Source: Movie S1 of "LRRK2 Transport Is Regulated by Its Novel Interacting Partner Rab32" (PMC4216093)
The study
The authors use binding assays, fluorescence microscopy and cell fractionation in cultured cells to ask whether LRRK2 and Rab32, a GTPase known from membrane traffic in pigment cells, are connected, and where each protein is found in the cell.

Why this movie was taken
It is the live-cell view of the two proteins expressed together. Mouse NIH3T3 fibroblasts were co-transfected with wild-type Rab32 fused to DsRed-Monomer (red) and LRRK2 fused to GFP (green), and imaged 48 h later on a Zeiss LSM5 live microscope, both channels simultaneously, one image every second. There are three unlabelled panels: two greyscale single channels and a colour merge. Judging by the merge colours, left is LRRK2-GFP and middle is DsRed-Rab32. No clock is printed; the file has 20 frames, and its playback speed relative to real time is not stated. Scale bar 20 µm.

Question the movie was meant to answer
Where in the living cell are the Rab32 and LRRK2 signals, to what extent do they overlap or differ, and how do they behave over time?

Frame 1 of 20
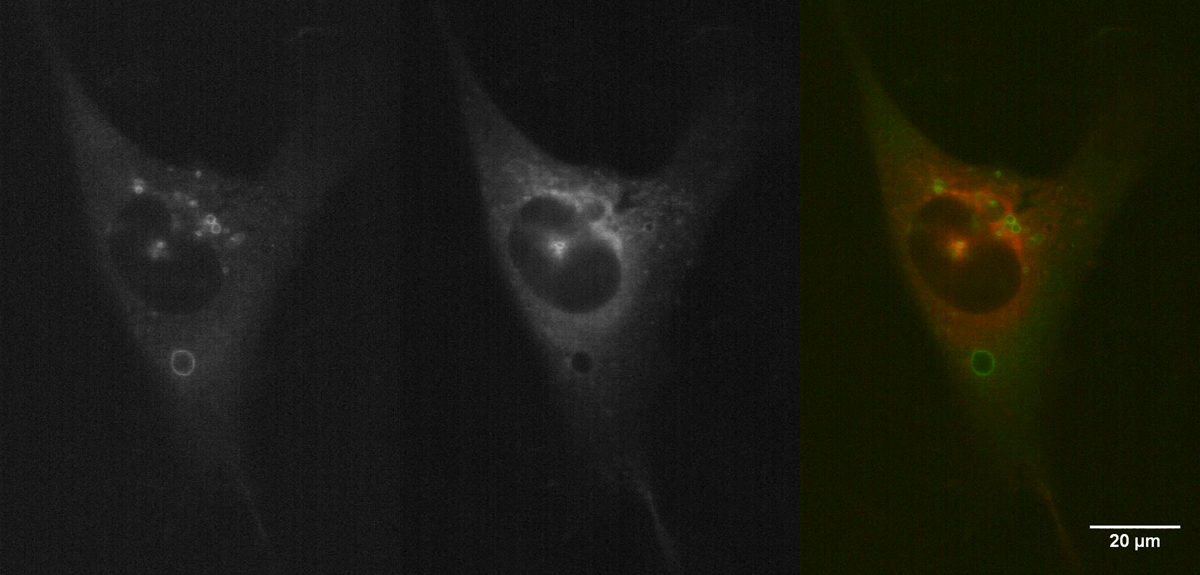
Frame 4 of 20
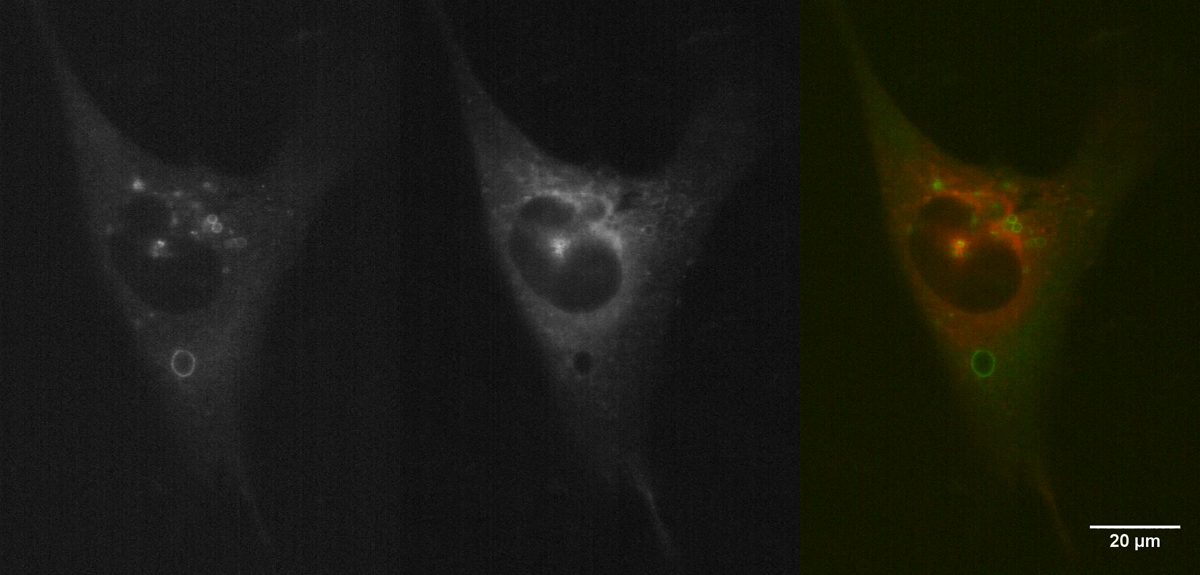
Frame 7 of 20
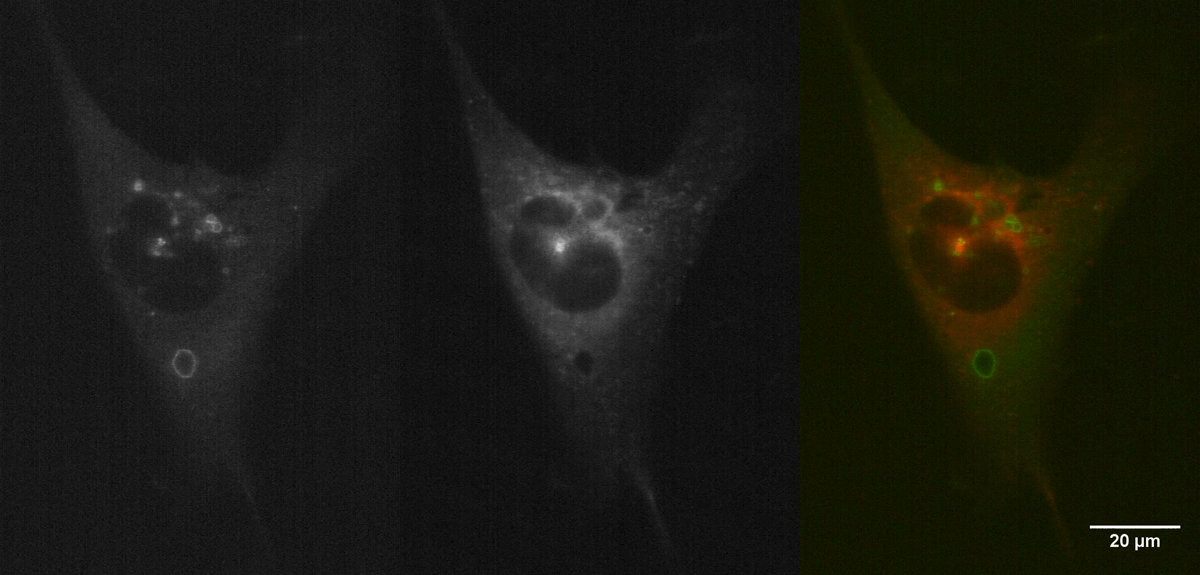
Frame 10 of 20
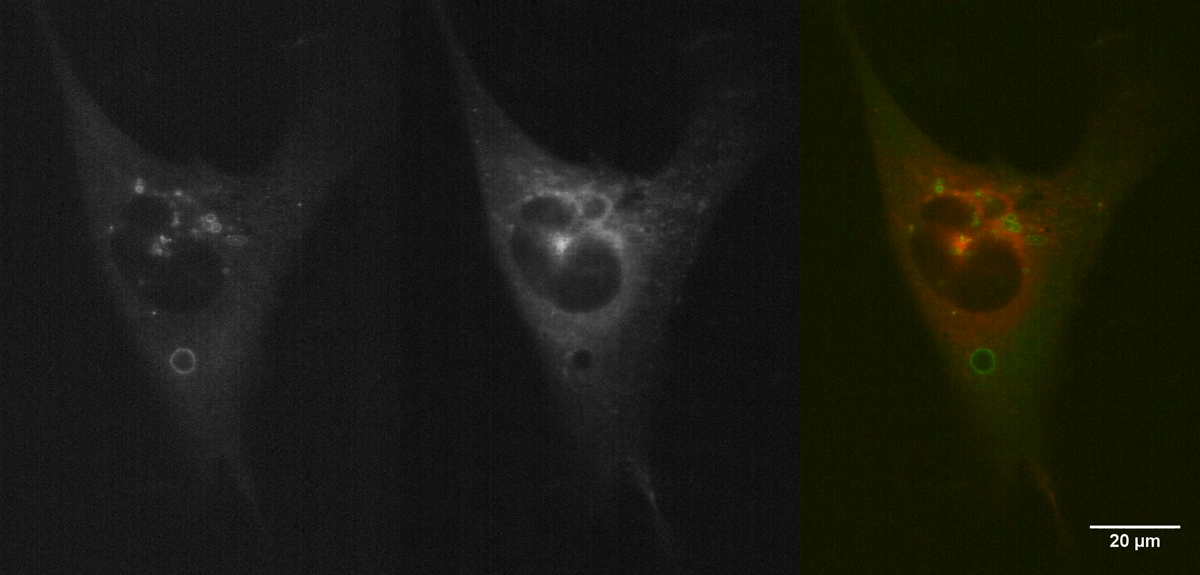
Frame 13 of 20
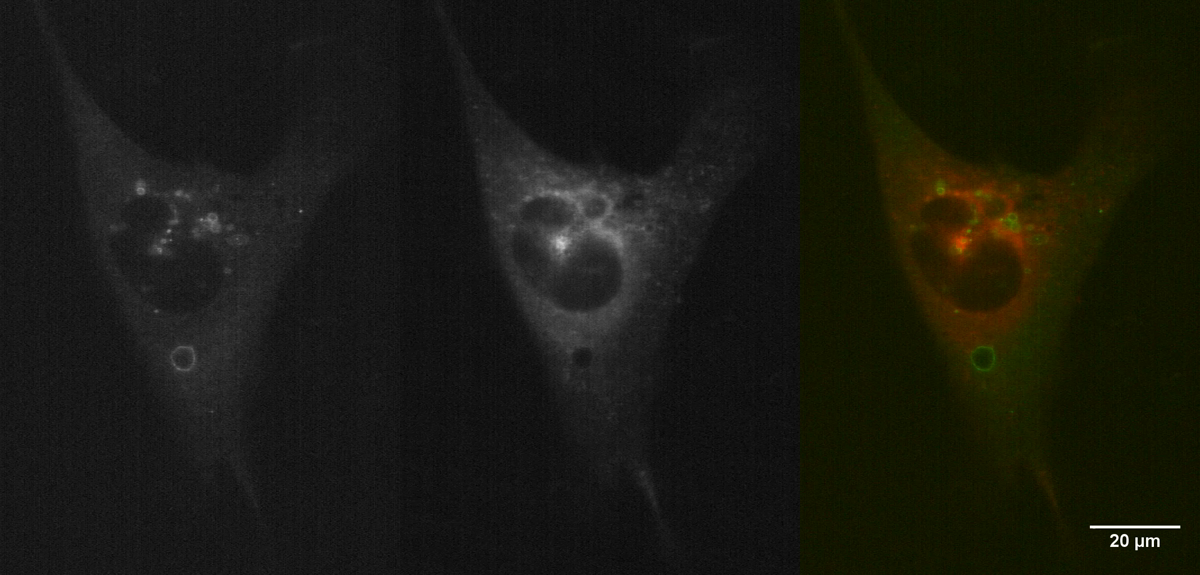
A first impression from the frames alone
LRRK2 coats a large vacuole through deformation and recovery with no clear Rab32 rim, so this membrane holds LRRK2 without obvious Rab32. Seen: LRRK2 outlines the whole vacuole in every frame, while Rab32 shows only a dark hole. The vacuole elongates and becomes angular around frames 5-8, rounds up near frame 10 and ends slightly oval. The coat stays complete but is fainter in the last frames. In the notch, by contrast, both proteins are bright together. Established: in other cells LRRK2 is recruited to stressed or damaged lysosomes. Inference: LRRK2 could hold this membrane through another Rab or a damage signal, with the shared notch membranes being a different class. The vacuole could be a swollen lysosome or a macropinosome. Rab32's perinuclear haze could hide a weak rim.

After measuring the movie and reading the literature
LRRK2 coats a vacuole showing little Rab32
In one living mouse fibroblast, the Parkinson's-linked kinase LRRK2 forms an unbroken shell around one 5-micrometre vacuole in all 20 frames, while its partner Rab32 shows a dark hole and at most a weak rim there.

What cannot be tested comes first. The movie has no organelle marker, no GFP-only control and no view of untagged Rab32, and the finding rests on one vacuole in one overexpressing cell. Cause, identity and Rab32-independence are therefore open.

What is seen is firm. A vacuole about 5 µm wide, on the tail side of the nucleus, carries an unbroken LRRK2 shell in 20 of 20 frames. The shell stands 1.9 times the local cytosol signal above its surroundings. In the Rab32 channel the same place is a dark hole rising to a plateau outside, without a peak at the shell.

The first reader named an averaged Rab32 peak as the refutation. It did not appear, but neither is Rab32 shown to be absent. A small fitted rim is positive in 16 of 20 frames with the best edge position (1.2 counts) and in all 20 if the edge is forced onto the shell (6.4 counts). That is roughly 2-13% of LRRK2's relative enrichment; single sectors vary in both directions, the highest reaching 0.42 of local cytosol at the best edge. Synthetic rims of 5-20% were recovered, so the test could have found one. The supportable statement is little Rab32 relative to LRRK2.

The shape change is real but slight: least round near frame 8, round again at frame 10, aspect ratio never above 1.13, then shrinkage and a 2 µm drift inward. Late fading is partly green bleaching.

Two comparisons weaken the wider reading. In the nuclear notch both proteins are enriched, but their peaks lie 0.8-2.7 µm apart, so a shared membrane is not shown. Of two small LRRK2 rings beside the nucleus, one has a local Rab32 peak just outside its rim in 19 of 20 frames, the other in 2 of 20. I therefore claim no class of Rab32-free rings. Movie S2 contains no vacuole.

The paper prints the ring, unmarked, in Figure 3A and does not mention it in the text read. Its marker figures for Rab32 contain no LRRK2. Later papers make LRRK2 on swollen or stressed lysosomes and phagosomes ordinary. The nearest reports that Rab32 accumulates on PIKfyve-swollen lysosomes together with LRRK2, so the scarcity of Rab32 here is the only new part.

A swollen endolysosome is my first choice, a macropinosome the main alternative, and a lipid droplet unlikely. LAMP1 and dextran imaging, endogenous Rab32 staining and Rab32-family knockout would decide.

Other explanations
1. Weak real Rab32 rim: fit positive in 16 of 20 frames at the best edge and 20 of 20 with a forced edge, but only 1.2-6.4 counts, and blur, out-of-focus cytosol or green spillover would also give a small positive value. About 25%.
2. Macropinosome rather than lysosome: fits size, inward drift and late shrinkage; no dextran or marker. About 30% for identity; compatible with the main reading.
3. Lipid droplet, or passive cytosolic GFP edge: a passive edge cannot give a rim 1.9 times cytosol above both sides; angular shape at frames 6-8 argues against a stiff droplet. About 8%.
4. Channel misregistration or display artefact: zero shift, concentric hole, parallel recording. About 2%.
5. LRRK2-GFP overexpression artefact: cannot be tested here.

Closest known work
Nearest: PMC12667755 (opened, passages): swollen lysosomes gain LRRK2 and several Rabs including Rab32 after PIKfyve inhibition; LRRK2 recruitment needs its Rab-binding sites. Same: LRRK2 on a swollen organelle. Left as new: one LRRK2-coated vacuole with little Rab32, in an untreated fibroblast co-overexpressing both.
PMC10791558 (opened, passages): LRRK2 on stressed lysosomes/phagosomes through V-ATPase-ATG16L1; Rab29 translocation independent of ATG16L1. Differs: drug-treated macrophages; no Rab32 in the passages returned.
PMC10399995 (opened, passages): Rab29 and LRRK2 on chloroquine-enlarged lysosomes; no Rab32 localisation in passages read.
PMC7221108 (opened, passages): LRRK2 on a subset of phagosomes.
PMC10551901 (opened, passages): LRRK2 pericentriolar recruitment in melanoma cells needs Rab38, not Rab32 or Rab29.
PMC10708889 (abstract only): Rab12 and damaged lysosomes.

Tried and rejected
Withdrawn from my first draft: 'two smaller rings also lack Rab32'. Separate tracking gave a local Rab32 peak in 19 of 20 frames for ring A and 2 of 20 for ring B; the bright haze makes this undecidable. Also tightened: 'three quadrants 4 counts or less' was replaced by 12 sectors, which scatter widely both ways. Rejected: misregistration; late coat loss as purely biological (17% green bleaching); ring search in Movie S2 (top scores lie at bright puncta, no vacuole seen).

